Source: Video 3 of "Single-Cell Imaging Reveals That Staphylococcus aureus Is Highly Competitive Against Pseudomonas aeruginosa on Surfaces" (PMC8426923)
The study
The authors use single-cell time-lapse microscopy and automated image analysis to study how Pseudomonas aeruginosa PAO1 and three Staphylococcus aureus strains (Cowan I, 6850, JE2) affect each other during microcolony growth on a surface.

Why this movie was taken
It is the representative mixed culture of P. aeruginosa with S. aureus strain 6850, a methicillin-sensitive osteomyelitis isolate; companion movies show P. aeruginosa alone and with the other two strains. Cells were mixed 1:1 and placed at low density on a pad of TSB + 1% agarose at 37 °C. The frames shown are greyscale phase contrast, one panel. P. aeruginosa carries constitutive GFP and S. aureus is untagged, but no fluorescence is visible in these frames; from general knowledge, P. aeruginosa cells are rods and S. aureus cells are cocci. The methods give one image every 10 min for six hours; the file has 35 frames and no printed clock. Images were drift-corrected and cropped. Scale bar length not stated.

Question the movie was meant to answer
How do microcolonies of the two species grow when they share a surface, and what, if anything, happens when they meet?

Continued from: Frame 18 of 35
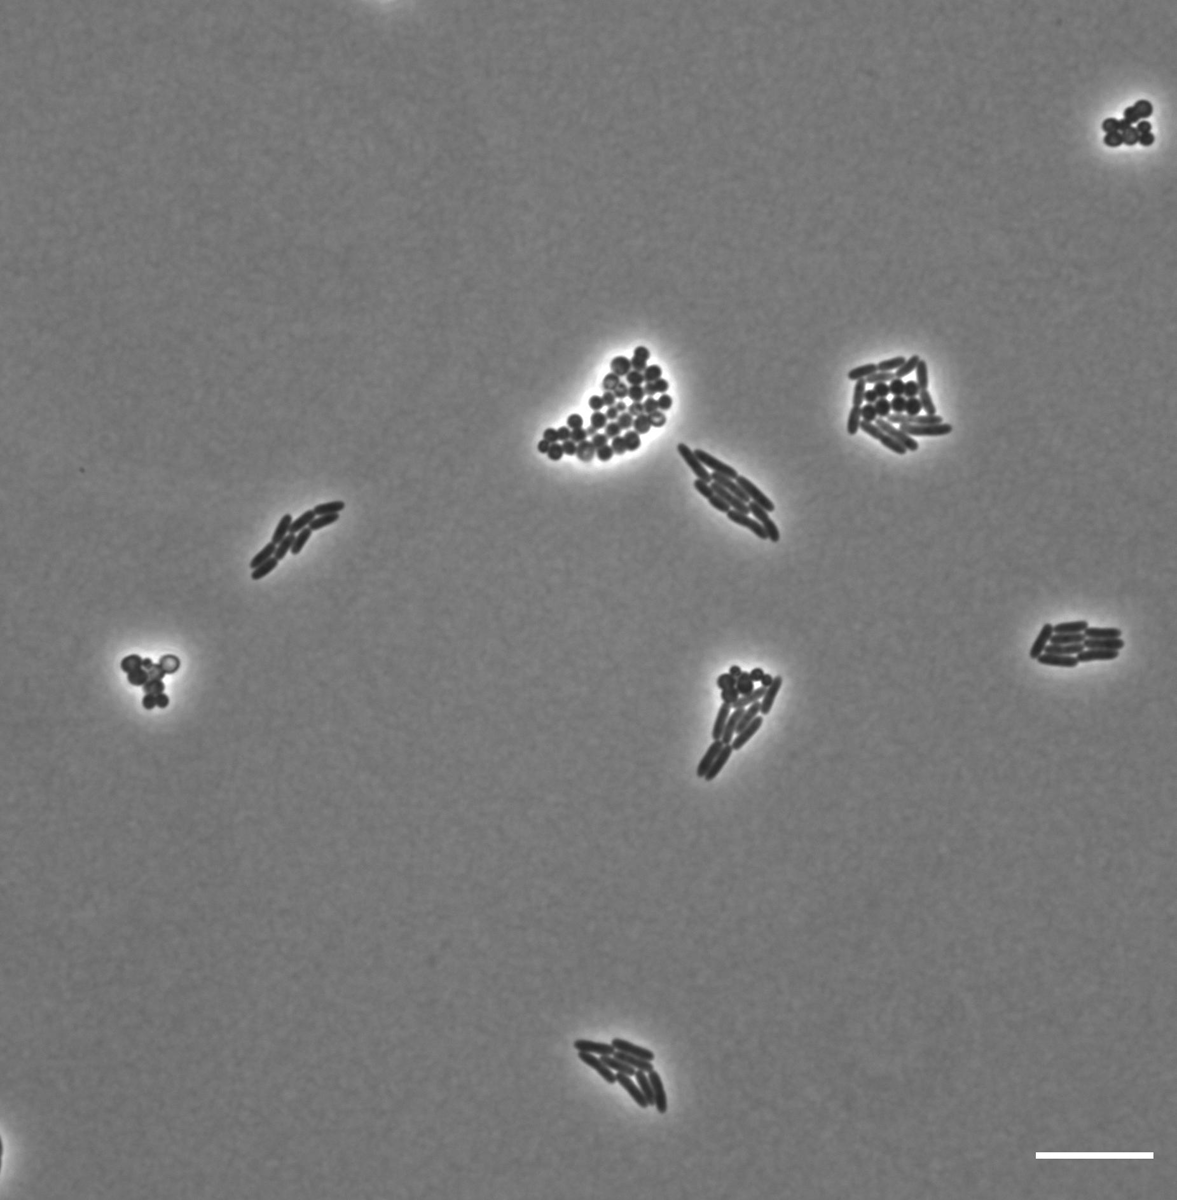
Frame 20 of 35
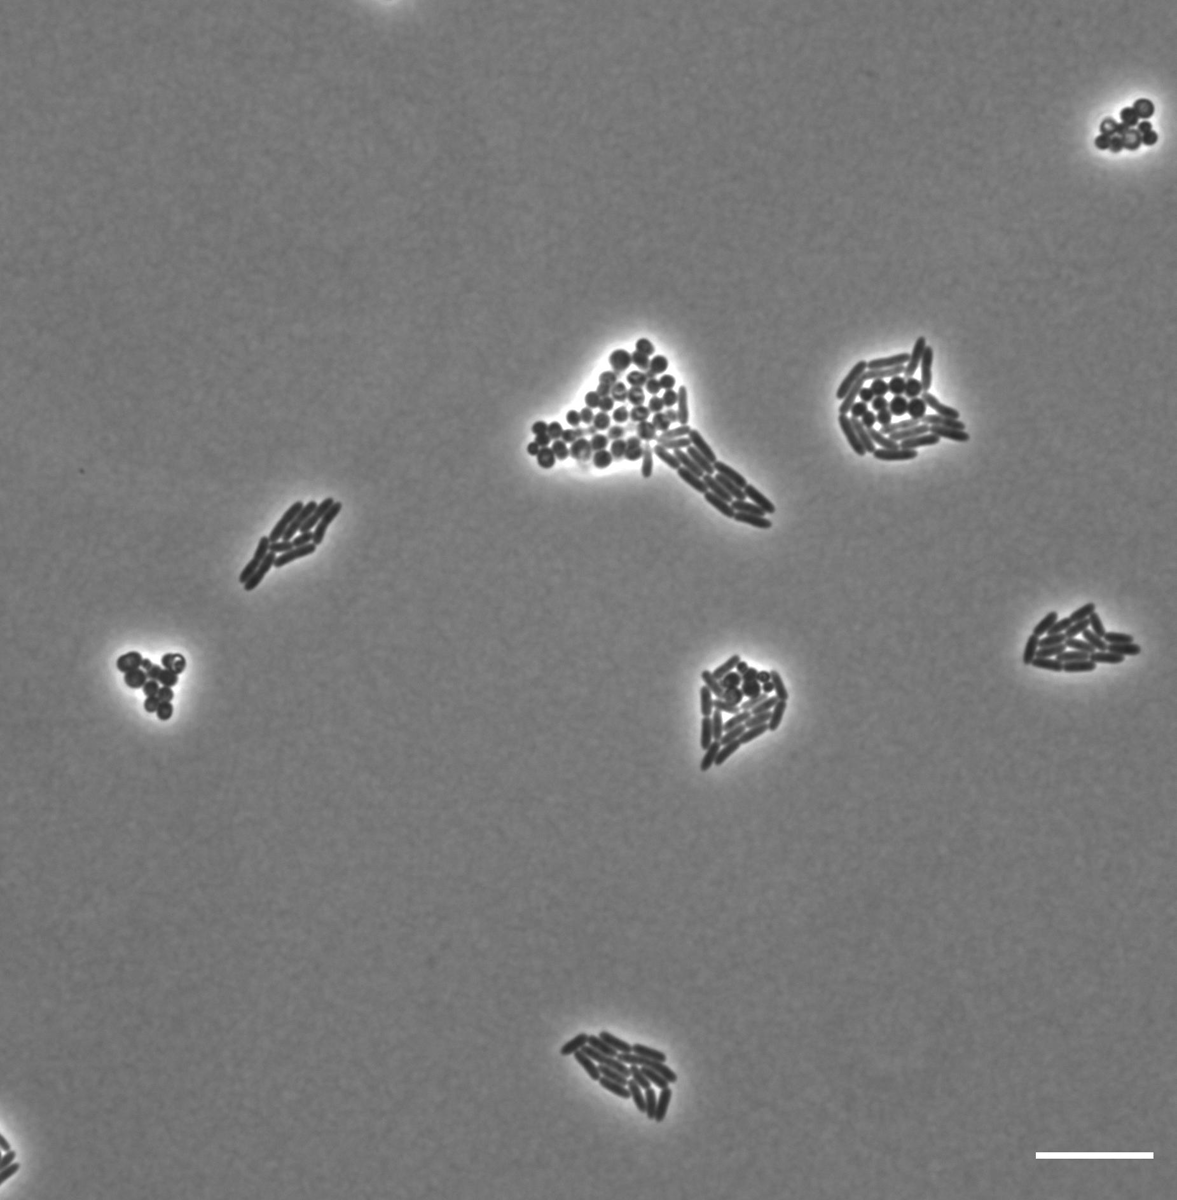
*P. aeruginosa* now meets the largest *S. aureus* colony, and its rods spread along the contact instead of stacking behind it. Within 10 min the leading end touches the coccal corner and a rod turns along the flank; 10 min later that rod lies flush with the cocci, another lies under the corner, and others wedge crosswise between. The colony's rear hardly moves, so elongation probably drives the front forward, while adhesion or capillarity bends it around the cocci. Type IV pili could help.

The same wrapping runs further at the previously stalled cocci: rods climb both flanks, then nearly enclose them as a gap opens behind. Isolated rod colonies also divide and buckle, so growth does not need contact.

*S. aureus* stays intact everywhere. The first enclosed group gains perhaps two cells while its rods splay outward, and isolated groups gain similarly few. The pale coccus in the leftmost group persists and darkens at its rim, supporting stacking or focus over lysis.

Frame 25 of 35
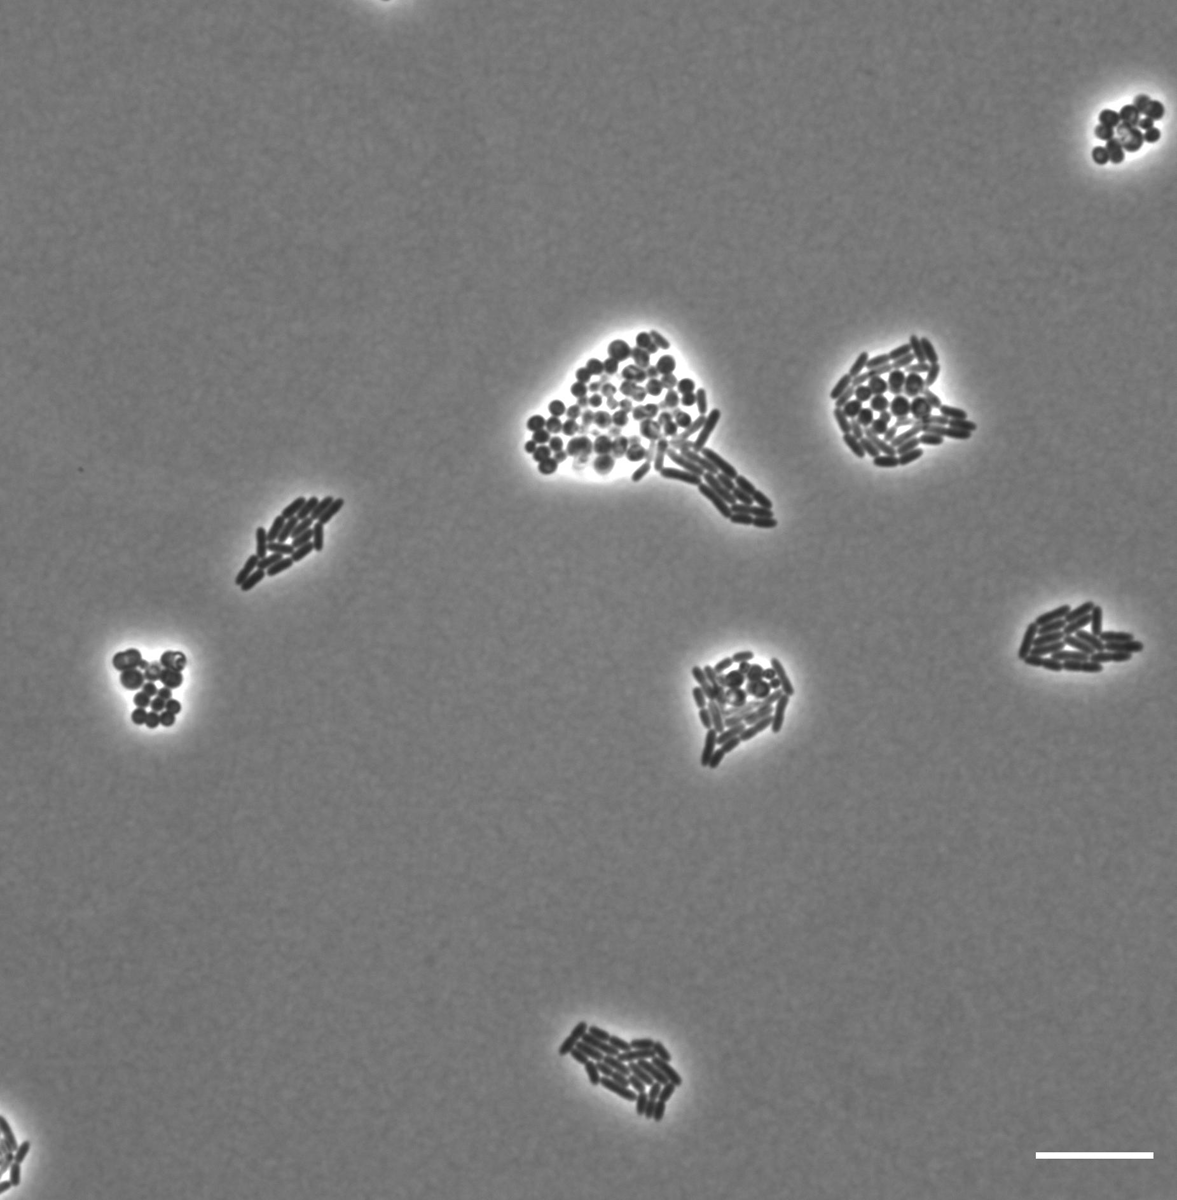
*P. aeruginosa* stops expanding almost at once, and contact is not needed for it. Its isolated colonies had been doubling in area about every 30 min; within a single 10 min interval all three drop to roughly a tenth of that rate, and over the 50 min their outlines gain only about 15%. Rods still divide, so cells become shorter. Because colonies far apart brake together, a pad-wide change such as loss of oxygen or of a preferred nutrient fits better than local crowding. *P. aeruginosa* growing alone in the companion movie brakes as sharply, slightly later, so *S. aureus* is not required.

*S. aureus* keeps adding a few cells in isolated and enclosed groups, and the largest colony fills out its concave edge. Some isolated cocci swell to about twice the founders' width, which suggests that growth is outrunning division there. Pale interior cocci persist, and none visibly disappears.

At that colony's contact corner, rods fan among the outer cocci. The flank rod divides, and in the last 10 min a rod lies at the colony's apex while one daughter is missing from the flank. That daughter probably slid two to three cell lengths along the margin, which favours pilus-driven movement over growth alone. Elsewhere the projecting rods of the first enclosure fold inward, and the gap behind the second coccal clump closes, tightening both wrappings without evident killing.

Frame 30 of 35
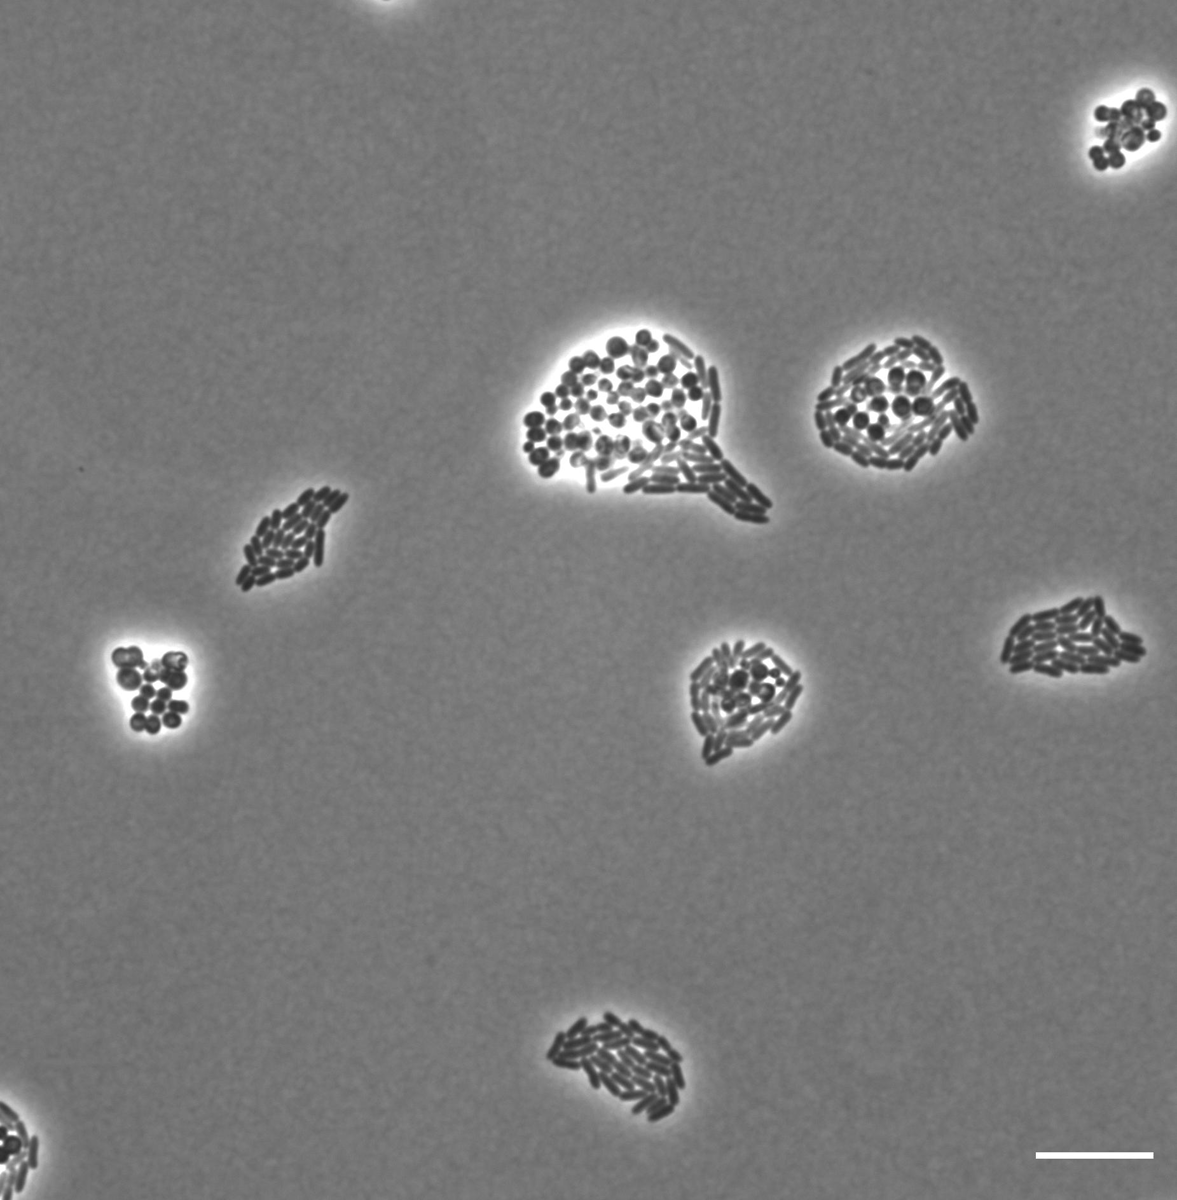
*P. aeruginosa* now shows individual movement, the strongest sign yet that growth pressure is not its only drive. At the largest coccal colony, a rod leaves the contact corner and within about 20 min lies well along the lower margin. A second joins it, and the last frame shows one upright and another slanting back toward the corner. On the opposite flank the rod at the apex is gone within 10 min and rods reappear lower down, then lie near the apex again, so movement there runs both ways. Such detached, reorienting cells suggest type IV pilus twitching, perhaps confined by the thin liquid film around the cocci.

The isolated rod colonies partly recover: they spread by about 35 to 40% over 50 min, more than twice the preceding gain though far below their early rate. *P. aeruginosa* alone in the companion movie shows a similar partial recovery, which fits a shift to another nutrient or to lower oxygen. These isolated colonies release no single rods. That fits a response to *S. aureus* contact or secretions, since other work saw rods leave rafts and move to *S. aureus* by type IV pili [PMC6910820], though the cocci may simply provide a track.

The projecting rods fold against the first wrapper, and rods crowd around the second clump. *S. aureus* persists inside both, with little clear gain in number; isolated groups also gain few, so inhibition and killing remain unproven.

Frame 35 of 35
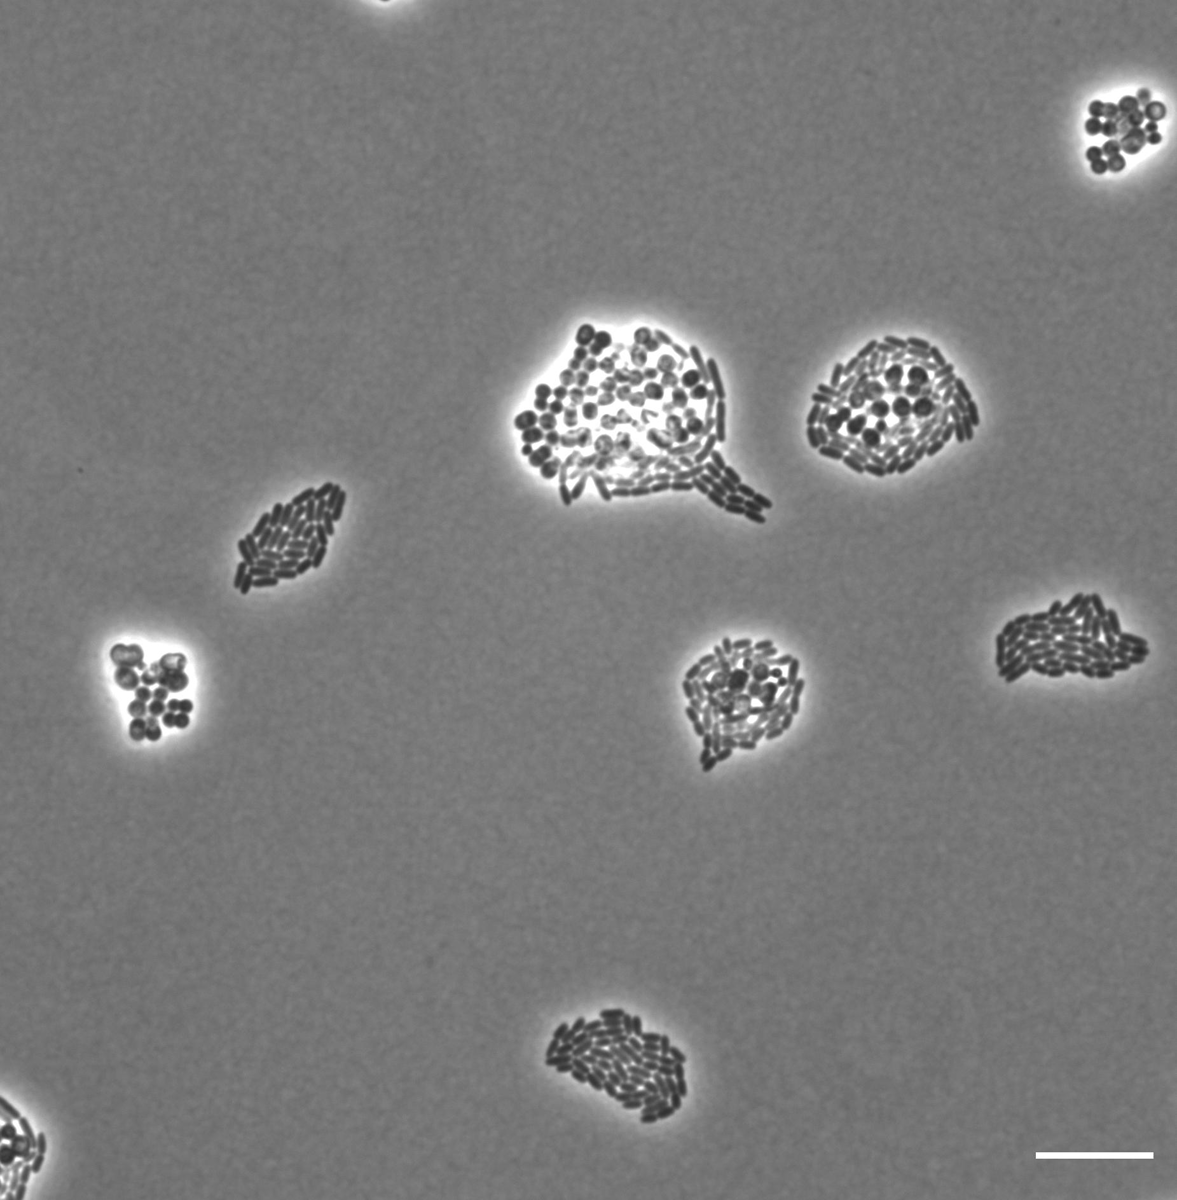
*P. aeruginosa* completes its encirclements rather than breaking them up. The first wrapper's notch closes within about 30 min, leaving a nearly continuous ring two to three rods deep. At the largest coccal colony, rods leave the flanks of the tail and line most of the lower margin. The lead rods advance about a cell length, tilt into a V, then barely move, so any twitching is brief and stays along the coccal edge; growth pressure from behind could also supply it. In other work *P. aeruginosa* lacking type IV pili grows around *S. aureus* instead of invading it [PMC11389416], so a ring alone does not prove motility.

One *S. aureus* cell very probably lyses. A swollen dark coccus at the big colony's upper edge turns pale within one 10 min interval, at about 320 min, and fades to a ghost while its neighbours stay dark, leaving a notch. No rod clearly touches it beforehand, so stress on an enlarged cell and a secreted lysin are both possible. Just before, two dark cocci beside it shift outward about one cell width with no rod against them, probably pushed by dividing neighbours. The paler interior is weaker evidence: large, growing colonies of strain JE2 look similar.

Around the second clump, rods crowd the cocci, some now pale, while dark cocci remain inside both wrappers. Isolated rod colonies slow again, gaining only about 10 to 20%. Contact has clearly redirected *P. aeruginosa*; large-scale killing is not evident.

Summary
Two species grow from a few founders on one surface. *S. aureus* 6850 forms attached clumps by dividing and keeping its daughters together. *P. aeruginosa* elongates, divides, and packs its daughters side by side. Some *S. aureus* separates within 10–20 min, and most rods divide by about 80 min. One founder rod touches cocci from the start, and by 130 min its descendants frame them. Rods reach a second clump by about 140 min and the largest coccal colony by 180–190 min, bending along each margin. Elongation, adhesion and capillarity could drive this. Isolated rod colonies double about every 30 min until 190 min, then all brake within one interval, partly recover by about 240–290 min, and slow again. *P. aeruginosa* alone does the same slightly later, so a pad-wide loss of oxygen or a preferred nutrient is likelier than an effect of *S. aureus*. From about 240 to 290 min a few rods move and reorient along the largest colony, possibly by type IV pili. By 340 min two coccal clumps are largely enclosed and the largest colony is lined along much of its margin.

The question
The movie answers this partly. Both species form microcolonies on the shared surface, and frames 15–35 show *P. aeruginosa* spreading around *S. aureus* on contact, while isolated rod colonies stay compact, as they do without *S. aureus*. Before the brake, isolated rods grow as fast here as alone (about 32 min per doubling from frame 14 to 20). Contact does not prevent early coccal growth: in frame 18 the enclosed group, from two founders, has about as many cells as the isolated groups. One swollen coccus at the edge of the largest colony very probably lyses at about 320 min, but dark cocci remain inside the wrappers in frame 35, so wholesale killing is not evident. Twitching, directed attraction and subtle growth effects cannot be decided without finer time steps, more fields and *S. aureus* 6850 grown alone.

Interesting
Enclosed cocci may slow late. Between frames 18 and 35 isolated groups roughly double to sixteen to twenty cells, whereas enclosed groups show about ten to thirteen. Confidence is low, because rods or stacking may hide cocci. Enclosure alone is not enough to stop growth: enclosed JE2 cocci in the companion movie multiply strongly. Tagged *S. aureus* 6850 imaged in three dimensions, beside HQNO- or LasA-deficient *P. aeruginosa*, would test local inhibition.

Wrapping probably depends on surface mechanics as well as motility, since the rods stay along the coccal edge, and in other work *P. aeruginosa* without type IV pili still grows around *S. aureus* [PMC11389416]. Confidence is moderate. A *pilA* mutant, inert coccus-sized beads and killed cocci would separate pili, geometry and secreted cues.

Strain 6850 swells. Even in isolated groups some cocci reach about twice the founders' width without splitting, and the cell that lysed was swollen too. Isolated Cowan I colonies in the companion movie stay more uniform and grow to far more cells. This could be a trait of 6850, its recovery from lag, or sensitivity to a diffusible *P. aeruginosa* product. The swelling is clear, but its cause is not. Septum dyes and propidium iodide in 6850 alone would distinguish these.

